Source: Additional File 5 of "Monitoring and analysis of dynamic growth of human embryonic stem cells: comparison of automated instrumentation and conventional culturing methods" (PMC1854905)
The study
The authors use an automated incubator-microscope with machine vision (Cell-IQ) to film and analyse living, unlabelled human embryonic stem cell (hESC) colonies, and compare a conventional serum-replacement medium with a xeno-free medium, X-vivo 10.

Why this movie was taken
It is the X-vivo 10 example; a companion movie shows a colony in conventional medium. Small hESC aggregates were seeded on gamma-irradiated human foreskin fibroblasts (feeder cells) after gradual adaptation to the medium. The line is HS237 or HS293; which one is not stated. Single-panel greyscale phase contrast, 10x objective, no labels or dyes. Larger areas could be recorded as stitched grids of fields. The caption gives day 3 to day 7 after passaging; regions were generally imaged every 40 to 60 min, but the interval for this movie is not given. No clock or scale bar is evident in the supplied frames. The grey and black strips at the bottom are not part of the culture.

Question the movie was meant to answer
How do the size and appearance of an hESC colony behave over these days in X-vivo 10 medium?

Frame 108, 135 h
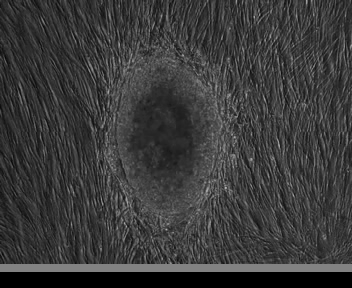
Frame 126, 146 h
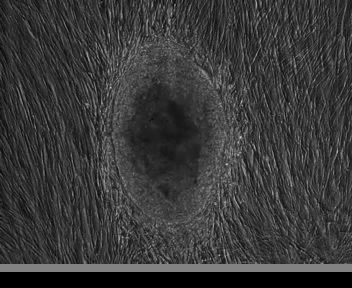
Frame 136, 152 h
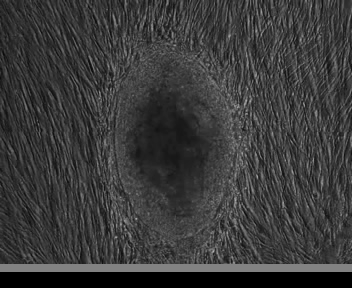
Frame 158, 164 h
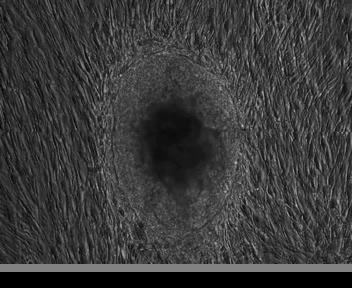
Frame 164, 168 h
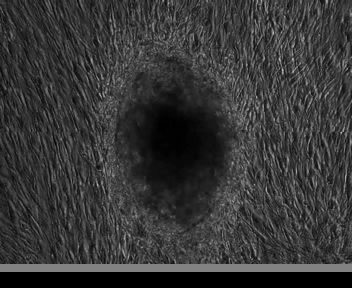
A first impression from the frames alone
The colony turns nearly opaque within about 6 h while being pulled slightly inward. Seen: at 162 h the colony has a moderate core and a broad pale rim; at 164 h the core is much darker; by 168 h most of the footprint is dark and its middle nearly black. The outline shrinks by only a few percent, and rim and nearest feeders move inward. Established: hESCs divide about once a day, so growth cannot do this. Inference: existing cells change state, by doming through actomyosin contraction, rounding, or dying while still held by cadherin junctions. Mass shedding, typical of dying colonies elsewhere, is not seen. The combination of high opacity, little area loss and preserved cohesion is not explained by the background.

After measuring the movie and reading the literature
Stem cell colony quickly darkens and pulls inward
In the last few images of one movie, one human stem cell colony whose spreading had nearly stopped draws slightly inward and turns from mostly pale to mostly dark within a few hours, while the feeder cells around it keep their brightness.

No test of mechanism can be run here: there is no height measurement, viability dye, inhibitor or later frame. What follows is one event in one colony.

The observation is real. It rests on four distinct pictures, frames 155, 158, 161 and 164. The core falls from 31 to 7 grey levels and dark pixels spread from 23% to 57% of the footprint, while distant feeders stay at 56-57 and remain sharp. All four quadrants darken. A lamp, exposure or whole-field focus change would not do this.

The tissue also moves. Corrected against distant feeders, the edge went outward by 0.5 to 1.0 pixels in six of six measured steps before frame 133, slowed over 136-151, then went inward by 0.4, 1.4 and 2.2 pixels. Touching feeders followed by up to 0.8. In the last two steps all four sectors move inward; in the step before, the right side does not. The amount is less secure: summed motion gives about 5% of the radius, but a separate scale fit ranges from 1% to 5% at the edge with poor correlation.

The interpretation is partly supported. Coherent contraction with thickening fits best, but compaction of about 10% cannot alone blacken the core, so light scattering or local thickness must also change. Death of a still-joined mass remains a serious rival; feeders may recoil rather than be pulled. The slowing is not a proven forerunner, because two earlier pauses were followed by growth. Handling is not a sufficient cause, because growth continued after the jump at 83-86. "Within 6 h" depends on an unstated interval; 2 to 5 h are compatible.

The companion movie does not repeat the event: its edge moves outward in 12 of 12 measured steps, although its dark mass deepens moderately. It ends at frame 119, too early to be a control for the final hours.

The source paper reports poorer growth in X-vivo 10, central differentiation at six to eight days and dark differentiated patches, but no rapid contraction. Pertussis toxin makes human pluripotent colonies contract within 12 h into dense multilayers (PMC2777408), and toxicant-exposed dying colonies contract abruptly, though with bright shed cells (PMC4743914). What is left as new is a single untreated instance of a known behaviour, at an age when decline is expected. A z-stack and viability dye during the final day would decide it.

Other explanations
1. Death of the mass while still joined, contraction being secondary: about 28%. For: growth nearly stopped first; dying hESC colonies show a late sharp contraction (PMC4743914). Against: that paper finds more bright extruded cells and higher minimum intensity in dying colonies; here the minimum falls and no colony-specific bright shedding is seen. No viability test, so not excluded.
2. Ordinary central differentiation or overgrowth alone: about 8%. For: the paper places it at day 6-8 and includes dark samples in its differentiated class. Against: change within three steps, with inward motion.
3. Focus, z-stack slice choice, exposure, stitching or shadow as main cause: about 4%. For: core texture is smooth and blocky, and its fine contrast falls (2.6 to 1.3). Against: feeders stay bright and sharp, 4 of 4 quadrants darken, tissue moves inward.
4. Handling as trigger (compatible with 1-2 and the lead). A jump at 133-136 precedes the slowing of growth, but after the jump at 83-86 the same colony kept growing in 6 of 6 steps (+0.26 to +1.39), so a jump alone is not sufficient. Paper does not date medium changes.

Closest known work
NEAREST, opened at passages: PMC2777408. Pertussis toxin makes hESC and hiPSC colonies contract inward within 12 h into dense, multilayered, thicker colonies (phase time-lapse, confocal), without altered proliferation, apoptosis or pluripotency. Same: fast coherent inward contraction and densification. Differs: drug, Matrigel, height measured; its control colonies expanded. Left as new: one untreated instance on human feeders in X-vivo 10, without height data.
PMC4743914 (opened): dying smoke-treated hESC colonies contract sharply at about 30 h. Same: late abrupt shrinkage. Differs: toxicant, Matrigel, bright shed cells, higher minimum intensity.
PMC1854905 (source, opened): central differentiation at day 6-8; no fast contraction.
Not opened, abstract leads only: PMC2500174 (Rho-Rock-myosin in ES cell contacts), PMC4585749 (edge myosin and traction).
Searched inside, nothing relevant: PMC5036041, PMC2856688.

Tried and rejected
Global exposure or focus change: rejected. Single bad tile: rejected. First motion estimate was contaminated by independent shifts of image parts; replaced by quadrant-corrected matching, which shows known growth as outward and far feeders as zero. Registration failed across 83-86 (correlation 0.07), so trends across it were not used. The scale fit was too weakly correlated inside the colony to fix the amount of shrinkage. Stall as a specific forerunner: weakened by earlier pauses at 30-33 and 39-42. Handling alone as cause: weakened by growth after 83-86. My first draft said File 4 ends one and a half cycles early and the stall began a day before the end; the frame counts give just under one cycle and about 0.6 cycle.

